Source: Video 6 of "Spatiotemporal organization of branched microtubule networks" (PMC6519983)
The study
The authors use Xenopus laevis egg extracts (cell-free cytoplasm) to study branching microtubule nucleation, in which new microtubules form from existing ones, and the roles of the proteins TPX2, augmin and γ-TuRC.

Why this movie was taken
It is a two-step solution exchange. Microtubules were formed for about 10 min in extract depleted of one protein (Alexa-488 tubulin, blue), soluble proteins were washed out, and extract depleted of another protein was added with Cy5-tubulin (red). EB1-mCherry (green) marks growing plus-ends. Left panel: augmin-depleted extract first, then TPX2-depleted. Right panel: the reverse order ("ID" in the labels is immunodepletion). All reactions contain 10 µM RanQ69L, which induces branching in complete extract, and vanadate to stop motor-driven sliding; microtubules are held on the coverslip by a TPX2 fragment that does not induce branching. TIRF microscopy. 0 s is the exchange; the printed clock runs from 60 to 263 s. The right panel is blank in the last frame. Scale bar 10 µm.

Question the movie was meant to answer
After the exchange, where does new microtubule growth appear in each panel, and does the order of the two extracts matter for branching?

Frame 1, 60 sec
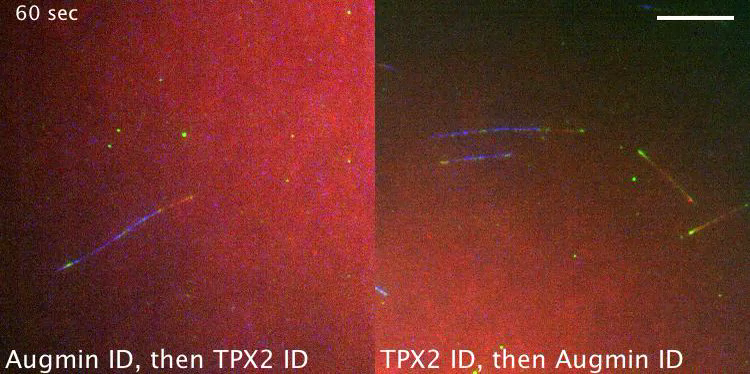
Branching microtubule nucleation makes new microtubules from the sides of existing ones. From other work, RanGTP, mimicked here by RanQ69L, frees both TPX2 and augmin from importins so that they can bind the lattice (PMC10318467), and γ-TuRC, which augmin recruits, templates a daughter growing at a shallow angle with its mother's polarity. Neither depleted extract should branch efficiently alone, so the exchange asks whether a factor left on the old lattice can work with the missing partner supplied later. On the left, old microtubules could retain TPX2 and then receive augmin; on the right, they could retain augmin and then receive TPX2. γ-TuRC should be available in both steps.

One minute after exchange, the old microtubules have survived and are elongating, and no branch has separated from them. On the left, the Alexa-488 microtubule continues in line into a Cy5 segment tipped by EB1, so the plus-end has resumed polymerizing with the new tubulin. A bright EB1 spot also sits on its old lattice, about 2 µm from the opposite, minus end; this could already be a young daughter's plus-end, but a single moment cannot tell a moving tip from a fixed spot. On the right, both old microtubules have similar EB1-tipped extensions. Two other filaments there carry Cy5 and EB1 but little visible Alexa-488, and seem unattached to old lattice; they probably nucleated independently after the exchange.

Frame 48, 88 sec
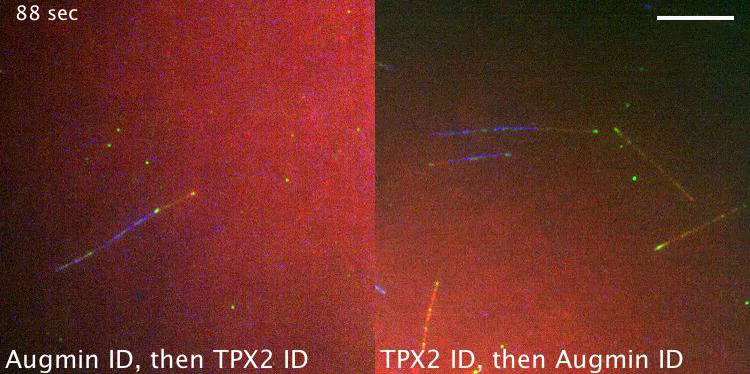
The left old microtubule is very probably already making a daughter that grows tightly along it. The EB1 spot near its minus-end advances about 3 µm toward the plus-end in 28 s (about 7 µm/min), and Cy5 signal rises on each stretch of old lattice as the spot passes and then stays, so this is a polymerizing tip rather than a spot drifting on the lattice. This is what retained TPX2 working with supplied augmin should produce, although no shaft has yet separated from the mother. The mother's own tip barely advances, although EB1 remains there, and from 84 s EB1 brightens where the Alexa-488 lattice meets its Cy5 extension.

On the right, plus-ends keep adding Cy5-tubulin, but no EB1 tip travels along the old lattice. The two Cy5-only microtubules each lengthen by about 4–5 µm in 28 s, roughly 10 µm/min. The two old microtubules extend more slowly, from opposite outer ends, so they are antiparallel neighbours. A third Cy5-only filament, about 8 µm long, appears between 81 and 88 s. Growth at these rates would add only about 1 µm in that time, so it probably assembled in solution and was then captured on the coverslip, rather than branching.

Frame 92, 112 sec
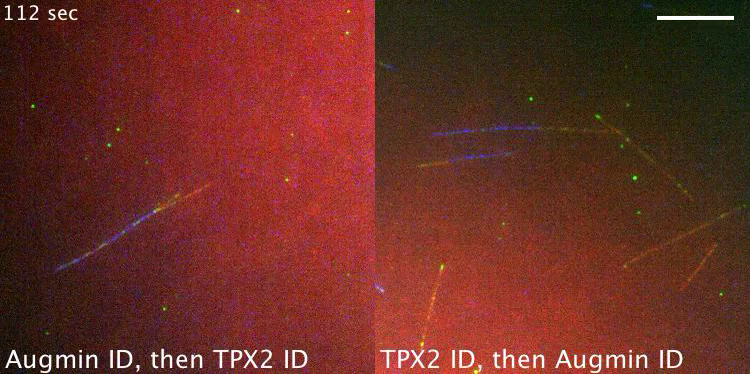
The left old microtubule now bears a daughter that has clearly separated, probably because TPX2 retained from the first extract works with augmin supplied by the second. EB1 leaves the junction between Alexa-488 lattice and Cy5 extension and moves away from it by about 3 µm in 24 s, roughly 8 µm/min. Behind it, from about 98–102 s, a thin Cy5 shaft separates at about 10° from the mother's own extension, whose tip also advances by about 3 µm. Both plus-ends point the same way, as expected of a branch. Overlap hides this junction daughter's origin, so it may have nucleated further back and grown along the mother first.

The tip that set out near the minus-end keeps growing to 95 s, about 6 µm from that end, then loses EB1 and stops. Its Cy5 trail stays on the old lattice, and EB1 and growth return at that same place by 109–112 s, so this daughter paused without visibly shrinking.

On the right, plus-ends keep growing, but I see no clear branch from the old lattice. The longer old microtubule's extension meets a Cy5-only filament that grows past it, so this apparent fork is a crossing. Another Cy5-only filament, at least 6 µm long, appears between 102 and 109 s away from old lattice, again suggesting capture from solution.

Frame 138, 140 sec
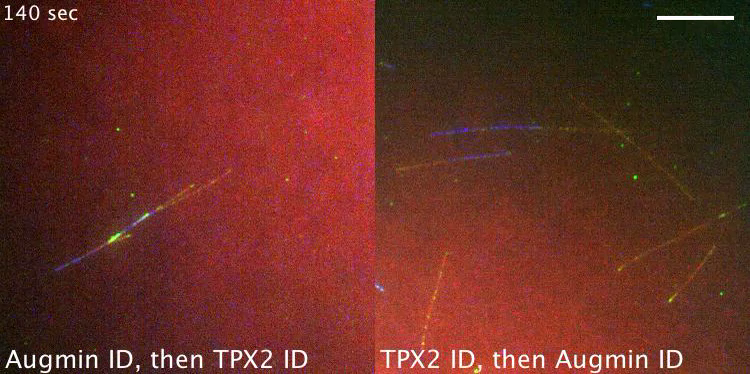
The left old microtubule is now branching at more than one place, which strengthens the case that lattice-retained TPX2 works with newly supplied augmin. The daughter that set out near the minus-end resumes growth and, by 123–126 s, leaves the Alexa-488 lattice at roughly 15°, then grows at about 6 µm/min toward the mother's plus-end. It separates about 8 µm from the mother's minus-end but its tip was within about 2 µm of that end a minute earlier, so the visible fork is not the nucleation site: daughters can hug their mother for several micrometres first. Its path lies on lattice built before the exchange, better evidence than the junction daughter gave.

Behind it, fresh EB1 gathers from 126 s about 7 µm from the minus-end and starts forward, and another EB1 spot advances farther along the old lattice at about 8 µm/min; both are probably further daughters still against their mother. EB1 is much brighter on the old lattice by 140 s, consistent with several overlapping new plus-ends, though I cannot count them. The junction daughter and the mother's own tip also keep growing.

On the right, several plus-ends elongate, including that of the shorter old microtubule (about 6 µm/min), so polymerization is not what is lacking. Its old lattices still show no branch, suggesting that TPX2 supplied second cannot readily use whatever augmin remains.

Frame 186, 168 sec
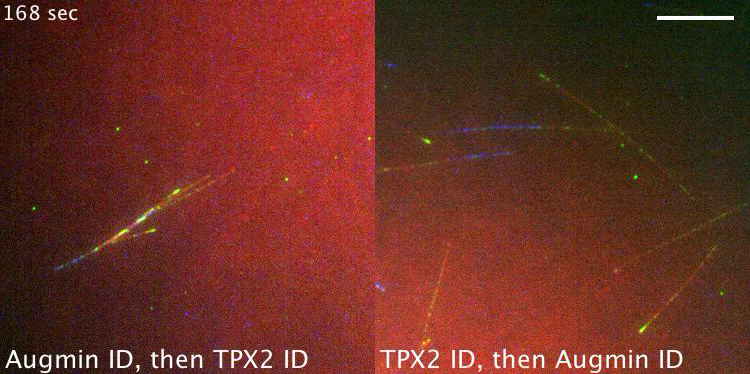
The left old microtubule is becoming a small, polarized branched network, and its new polymer now comes mainly from daughters, since its own tip adds only about 1 µm in 28 s. One EB1 spot leaves the Alexa-488 lattice and travels beside the junction daughter as a second one there, about 5 µm at 10 µm/min. The bright EB1 cluster behind it advances at about 8–10 µm/min, and fresh EB1 appears from 147 s about 6 µm from the minus-end. These spots move in the same direction, which fits successive daughters nucleating on old lattice and growing along the mother, probably where TPX2 was retained. The daughter born near the minus-end adds about 3 µm, holding its shallow angle.

On the right, two Cy5-only plus-ends grow at about 11–13 µm/min, while another nearly stalls and loses EB1. Two short EB1-rich filaments appear at about 165 s. One lies beyond the Alexa-488 end of the longer old microtubule, with no attachment that I can see, so capture from solution is likelier than branching. The other emerges at the rear end of a Cy5-only filament, so even if it is a branch it does not come from old lattice.

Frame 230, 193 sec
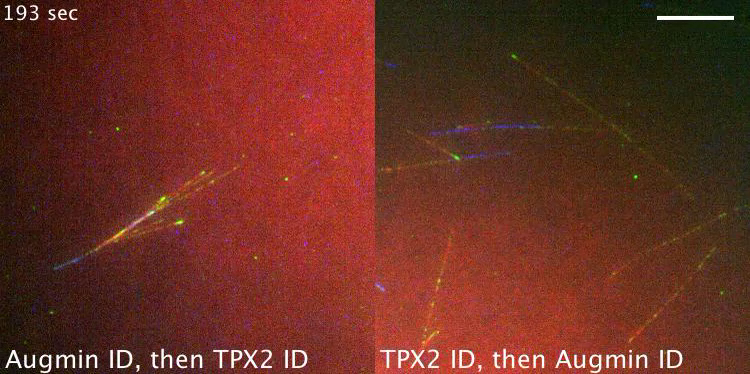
The left old microtubule keeps adding daughters, so its retained TPX2 probably continues to support branching with the supplied augmin. From 172 s a second EB1 tip leaves the Alexa-488 lattice behind the minus-end-born daughter. It first moves at about 14 µm/min against the leader's 8–10 µm/min and closes to about 2 µm by 182–186 s, but then slows, falls back and dims, leaving two closely spaced Cy5 shafts. Another EB1 cluster begins to diverge near the old lattice's plus-end. The second junction daughter gains about 4 µm on the first, whose own tip has nearly stopped with little EB1. All these tips point the mother's way, fanning out at shallow angles, while the mother's own tip adds less than 1 µm. No new tip starts on the lattice nearest its minus-end.

On the right, the EB1-rich filament first seen near the longer old microtubule grows at about 10 µm/min and its plus-end runs into the shorter one by about 189–193 s. A branch would grow away from its mother, so this is an encounter. A short Cy5 streak also comes into view beside the longer old microtubule, with EB1 by 186 s at the end facing that microtubule's minus-end. That orientation is wrong for a branch, and I see no clear branch from either old lattice.

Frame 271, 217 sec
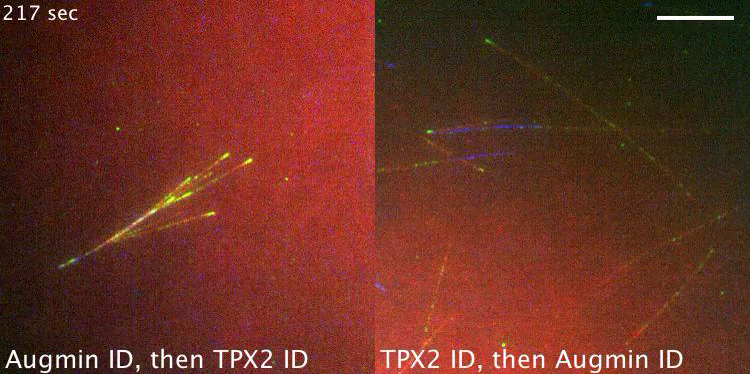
The left network keeps adding plus-ends, and branching resumes near the mother's minus-end, where her earliest daughter also set out, so TPX2 was probably retained along most of the mother. EB1 appears within about 1 µm of that end by 200–203 s and moves about 2 µm toward the plus-end by 217 s, probably a young daughter not yet separated. Two EB1 tips from the central cluster diverge from the bundle. The second junction daughter overtakes the stalled first at about 200–203 s and leads that side of the fan at 8–9 µm/min, while the minus-end-born daughter grows at 9–10 µm/min. The mother's own end loses EB1 and seems to draw back by 1–2 µm by 203 s. A bright tip then advances along that line at about 10 µm/min, either rescue or a daughter overtaking it.

On the right, the EB1 tip beside the longer old microtubule travels about 4 µm toward that microtubule's minus-end. This opposes a branch's expected polarity, so an independent antiparallel microtubule is likelier. The EB1-rich filament crosses the shorter one and grows onward while its rear end recedes, so it was probably not anchored there. The other EB1-rich filament, at the rear of a Cy5-only one, now appears to continue on both sides of it, which favours a crossing over a branch.

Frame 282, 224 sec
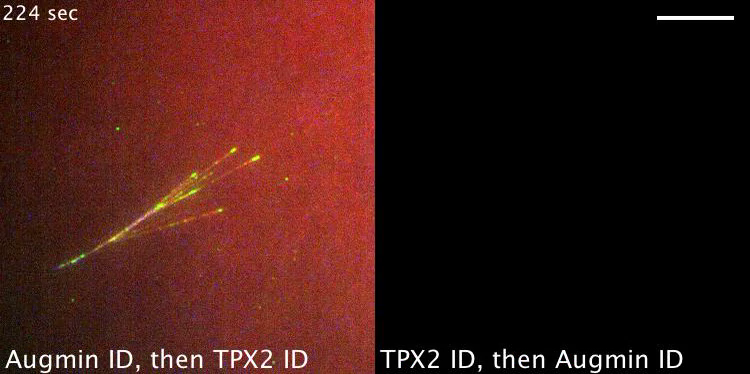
The left network grows both by elongating existing daughters and, probably, by nucleating again near the mother's minus-end, supporting the view that TPX2 was retained there too. The young EB1 spot in that region advances a further 1.4 µm or so along the Alexa-488 lattice (about 12 µm/min), and by 224 s a second bright EB1 spot sits behind it. If that is another plus-end, two daughters have started close together, though neither shaft has separated. The separated plus-ends farther along each add about 1–1.4 µm (roughly 8–12 µm/min), keeping their shallow angles and the mother's polarity.

On the right, neither old lattice shows a clear branch by 221 s, although the long Cy5-only filament still elongates at about 9 µm/min. In line with the longer old microtubule's extension, a shaft at least 12 µm long comes into view within about 4 s beyond the crossing where that extension had seemed to end, with EB1 far along it by 221 s. This is much too fast for growth: either the old plus-end had been growing above the illuminated layer and has now settled, or an independent filament landed in line. Another Cy5 filament, at least 4–5 µm long and lacking obvious EB1, appears as suddenly away from old lattice and was probably captured. The panel's record then ends; its blankness at 224 s is not depolymerization.

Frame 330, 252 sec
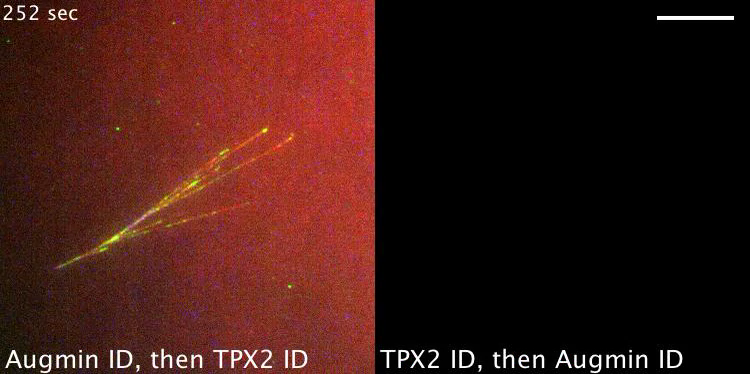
The left network still supplies new plus-ends from the old lattice even as two of its long-running tips lose EB1. The two EB1 spots first seen near the mother's minus-end have both moved along the Alexa-488 lattice toward the plus-end. The leading one merges with the central bundle, and the second sits just beside the mother by 252 s, probably a daughter starting to separate. A third appears at the extreme minus-end at 238 s and advances about 3 µm by 252 s (about 12 µm/min), so nucleation there very probably recurs. More EB1 streaks enter the fan behind the minus-end-born daughter, most likely fresh daughters following it, though branching from that daughter cannot be excluded.

The second junction daughter and the tip on the mother's own line grow at about 10–12 µm/min until 249 s. The minus-end-born daughter slows from about 9 to 6 µm/min as its EB1 nearly vanishes, and the tip on the mother's line also dims at 252 s. EB-family proteins bind the GTP form of the lattice, and cap length is linked to stability (PMC7018511), so these caps are probably shrinking before a pause or catastrophe; neither shaft has visibly shortened.

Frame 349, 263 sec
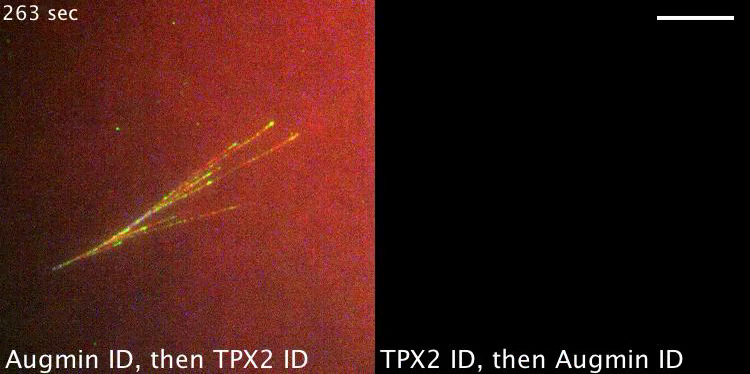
The left network is now turning over as well as growing: the minus-end-born daughter, which had nearly lost EB1, has shortened by about 2 µm, mostly after 256 s. A catastrophe is likely, since the protective cap was already fading, though an EB1 spot now lies close to the receding end. The tip on the mother's own line is not shrinking; it pauses, regains EB1 by 260 s and adds just under 1 µm, while the leading junction daughter slows to about 7 µm/min.

Younger plus-ends replenish the array. The central EB1 cluster advances about 2 µm (11–12 µm/min) and resolves into at least two tips. The spot beside the mother moves about 2 µm at a similar rate, staying just off the old lattice, which strengthens its reading as a separating daughter.

In these examples, order matters: old lattice clearly branched only when TPX2 came first and augmin second. This agrees with other work in which TPX2 must bind the microtubule first for the branching site to assemble (PMC10284871). Lattice-retained TPX2 probably prepares sites for augmin and γ-TuRC, although carryover or incomplete depletion cannot be excluded here.

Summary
Branching nucleation multiplies microtubules while preserving polarity. From other work, TPX2 and augmin on an existing lattice bring in γ-TuRC, which templates a shallow-angle daughter. Here, old microtubules survived the exchange and had EB1-tipped Cy5 extensions by 60 s.

In the augmin-depleted-then-TPX2-depleted order, an EB1 tip was already on old lattice about 2 µm from the mother's minus-end at 60 s. It grew along the mother at about 7 µm/min, leaving Cy5 behind it, paused near 98–109 s, and left the Alexa-488 lattice by 123–126 s. A second daughter separated at the plus-end junction by 98–102 s, and more followed along the middle of the mother. Many tips hugged the mother for micrometres before separating at about 10–15°, all pointing her way. Daughters mostly grew at 6–12 µm/min. New tips started near the minus-end again from 200–203 s. Turnover also began: the minus-end-born daughter lost EB1 by 252 s and receded by 263 s while younger plus-ends advanced.

In the reverse order, old ends elongated and independent Cy5 filaments appeared, grew and crossed old lattice, but neither old microtubule clearly branched by 221 s, when the record ends. The one EB1 tip that ran along old lattice went toward its minus-end, the wrong way for a branch.

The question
New growth came from both the sides and the plus-end of old lattice when TPX2 was present first and augmin second (60–88, 112, 140, 193 and 224 s). In the reverse order it came only from existing plus-ends and separate filaments (112 and 193 s). Order therefore matters in these examples, consistent with TPX2 staying bound and acting before augmin, as other work also finds (PMC10284871). In the study's companion exchange (Video 7), TPX2 came first but the second extract lacked γ-TuRC; the old microtubule only elongated, with no moving EB1 tips on old lattice. γ-TuRC left from a first extract is therefore probably not enough.

The answer is clear for what this field shows but partial for mechanism. There is one mother on the left and two main old microtubules on the right. TPX2 and augmin are not labelled, augmin may simply have washed off, and the right panel is blank from 224 s.

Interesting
1. Independent Cy5 filaments accumulate only on the right, where the second extract contains TPX2 (112 and 193 s). Soluble TPX2 may promote nucleation away from old lattice. Confidence is low to moderate, since capture could differ and the brighter left background could hide dim filaments. Counting filaments across many fields, with TPX2 added back at graded doses, would test it.

2. Daughters start near the mother's minus-end both first (60–88 s) and late (200–238 s), with middle and plus-end sites active between. In Video 8, labelled TPX2 first marks the older, minus-end part of a microtubule and later reads as patches along it. Early minus-end branching fits TPX2 loading oldest lattice first; the gap could be patchy TPX2 or chance. Confidence is low, from one mother. Labelled TPX2 imaged before exchange, mapped against origins, would test it.

3. The mother's own tip adds about 3 µm between 88 and 112 s but under 2 µm between 140 and 193 s, while daughters grow near 10 µm/min. Her end may be damaged or held by the coverslip, or daughters may compete locally. Confidence is moderate for the difference, low for its cause. Comparing mothers with and without daughters, at varied attachment density, would separate these.

